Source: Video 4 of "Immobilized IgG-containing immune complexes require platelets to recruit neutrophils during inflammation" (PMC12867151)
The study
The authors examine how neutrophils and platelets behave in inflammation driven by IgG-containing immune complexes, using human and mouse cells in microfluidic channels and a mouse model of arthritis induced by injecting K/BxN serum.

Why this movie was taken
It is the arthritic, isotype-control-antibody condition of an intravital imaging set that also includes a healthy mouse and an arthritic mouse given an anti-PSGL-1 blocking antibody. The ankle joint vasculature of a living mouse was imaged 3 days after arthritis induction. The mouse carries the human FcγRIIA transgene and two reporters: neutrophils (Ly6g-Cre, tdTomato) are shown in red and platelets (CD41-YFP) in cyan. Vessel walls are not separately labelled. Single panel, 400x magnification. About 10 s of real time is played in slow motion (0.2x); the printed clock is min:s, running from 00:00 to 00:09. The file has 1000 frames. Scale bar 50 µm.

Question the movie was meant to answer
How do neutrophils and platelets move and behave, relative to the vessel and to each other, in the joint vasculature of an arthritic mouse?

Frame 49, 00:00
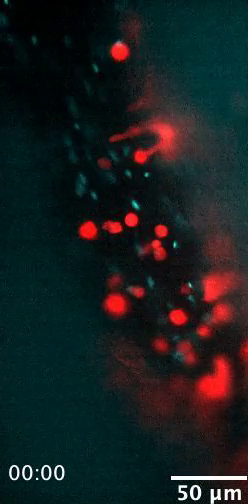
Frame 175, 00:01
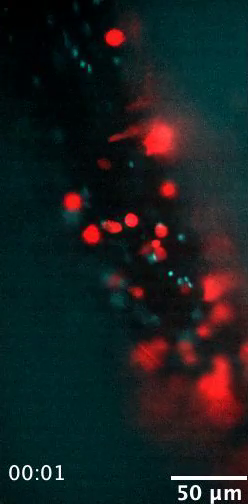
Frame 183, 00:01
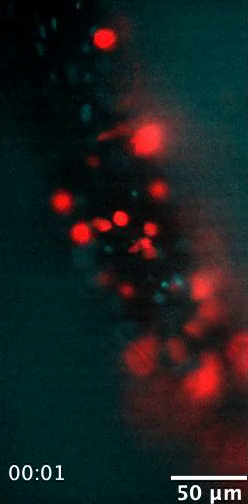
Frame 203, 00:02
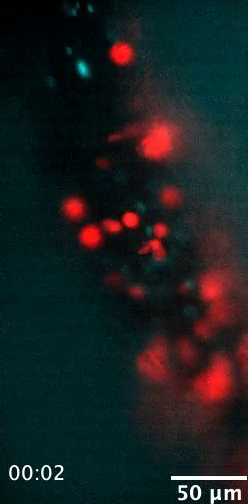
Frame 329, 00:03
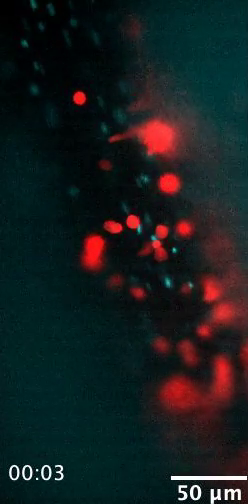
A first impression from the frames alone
Near-flank release point also repeats, and lies at about the same level along the vessel as the opposite-flank release point. Seen: the notes stressed the shared capture site, but the sampled launch sites match too. The first bolting neutrophil at frame 49 and the second at frame 203 sit within roughly 2 µm of each other before each jumps about 30 µm. Drawn across the flow, this point lies at about the same distance along the vessel as the opposite-flank launch point (within roughly 10 µm by my estimate from the sheets). The last neutrophil, at frame 999, is slowing only a few µm short of it. Inference: a feature spanning the vessel width, such as a calibre change, a joining branch or a boundary between endothelial segments, may release rollers on both sides. This differs from a single sticky patch.

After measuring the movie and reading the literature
Rolling neutrophils let go at one level
In one 10-second film of one inflamed mouse joint vessel, all six slowly rolling white blood cells that reached a certain level along the two visible edges let go within about 9 to 14 micrometres of each other along the vessel, while the one cell followed in mid-vessel did not.

Neither the wall nor depth can be read in this film, and the two other intravital movies hold too few rollers to test repetition. What follows is one vessel over 10 seconds.

Neutrophils rolling along the two visible edges lose their grip at a repeatable level: 6 of 6 edge rollers that reached it. On the near flank the first creeps at about 45 µm/s and bolts at frame 49. The second bolts at frames 211-213, not 203 as first written, about 6 µm further on. A third leaves at frame 391, but inside a breathing-related focus dip, so it is the weakest case. The opposite flank adds three clean cases, at frames 105, 541 and 827. The last near-flank cell is hovering about 6 µm short when the film ends and tests nothing.

Projected on the platelet flow axis, the six launches span 9 µm, or 9-14 µm for modest axis errors. This supports the observation, with its launch frame and 2 µm spacing corrected. The test was chosen after seeing the data: six-cell clustering is unlikely by chance (p below 0.001), but near-flank clustering alone (p 0.05-0.09) and flank-to-flank agreement alone (p about 0.05) are weak.

Near-flank bolts peak at 295 and 415 µm/s, close to nearby platelets (317-436), so grip is largely lost. Five of six were seen to slow again, 28-66 µm on. The roughly 2 µm jump quoted for breakage of one tether is far smaller.

The first reader proposed a feature spanning the vessel width. The one mid-width cell followed speaks against that: it begins rolling just beyond the level where edge cells release. Several edge cells also bolt elsewhere. Near-edge and mid-vessel platelets show no speed step at the level, but near-edge platelets do speed up about 37% over the next 29 µm. On the opposite flank, bolting cells outrun the measured platelets, so a step there is not excluded. The visible lumen tapers gradually, confounded by focus. Patchy adhesiveness is the best reading at about 50%, geometry next at about 30%. Which molecule or deposit would make a patch is untested.

The source paper counts free, rolling and adherent cells and does not map release. Its IgG staining is patchy but is not linked to rolling. Place-dependent arrest at vessel expansions is the nearest known result opened. What remains new is the repeated release level on two edges, a modest new case of a known kind.

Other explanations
1. Geometry (taper, curvature in depth, joining branch) raises shear or takes cells off the wall, about 30%. For: visible platelet band narrows from about 70 to 50 µm over s = 40-130; the 37% near-path rise; blur diameter grows through the jump (N1 11.8 to 14.5 µm, L1 9.8 to 11.1), so a depth change is possible. Against: no step at the launch level; mid-vessel platelet speed flat; right tissue edge nearly unchanged; no branch visible. Band width is confounded by focus and clipping. No test of depth could be run.

2. Ordinary jerky rolling or tether rupture with chance clustering, about 15%. For: few cells, post-hoc test, near-flank clustering weak, bolts of L1, L2 and N2 elsewhere. Against: six-cell clustering p < 0.001 in a simple null; tether-break jumps quoted as about 2 µm, here 28-66 µm.

3. Breathing or flow pulse, about 5%. N3 and N2 launch near a focus dip. Lumen speed at N1, N2, L1, L2, L3, M is at percentiles 52, 38, 16, 16, 41, 25, so no surge; N2's uses only frames after launch, and N3's (percentile 0) is unreliable because of defocus.

4. Platelet contact. N1 carries a platelet upstream and leaves it behind as it bolts; N3 has one behind; none is obvious on N2, L1, L2, L3 (2 of 6). Cannot explain the common level, may affect timing.

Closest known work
Nearest opened: PMC6008471 (passages): leukocytes preferentially arrest at vessel expansions in vivo and in channels. Same: place-dependent adhesion. Differs: arrest, not repeated release; no expansion step measured here.
- PMC8230032 (passages): jerky rolling; tether rupture gives jumps of about 2 µm. Differs: jumps of 28-66 µm recurring at one level.
- PMC9672103 (passages): extravasation hotspots near mast cells, used by several consecutive neutrophils. Differs: wall exit, not release of rollers; no rolling or firm-adhesion defect without mast cells.
- PMC12867151 (source): counts only.

Left as new: only the repeated release level, on two edges of one vessel, for six successive rollers. Uneven adhesion-molecule expression along venules is established knowledge, with no paper opened. Ten searches, limited to titles and abstracts, found no report of such a level.

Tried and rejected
- Frame 203 as the launch: N2 still rolls until 211.
- Breathing/focus artefact: real and periodic, but out of step with four of six launches.
- Flow surge at launch: none seen where measurable.
- Abrupt platelet-speed step: not found on the near flank or mid-vessel; the same measurement recovers the wall-to-centre gradient (8-10 versus 14 px per frame) and the slowing below y about 190. Not decisive on the opposite flank.
- Calibre step: gradual taper only, focus-confounded.
- Single full-width line: contradicted by M.
- L3 failed in the first tracker and was re-tracked with a wider gate.
- Not possible here: wall label, depth, wall shear, longer recording to follow N4.

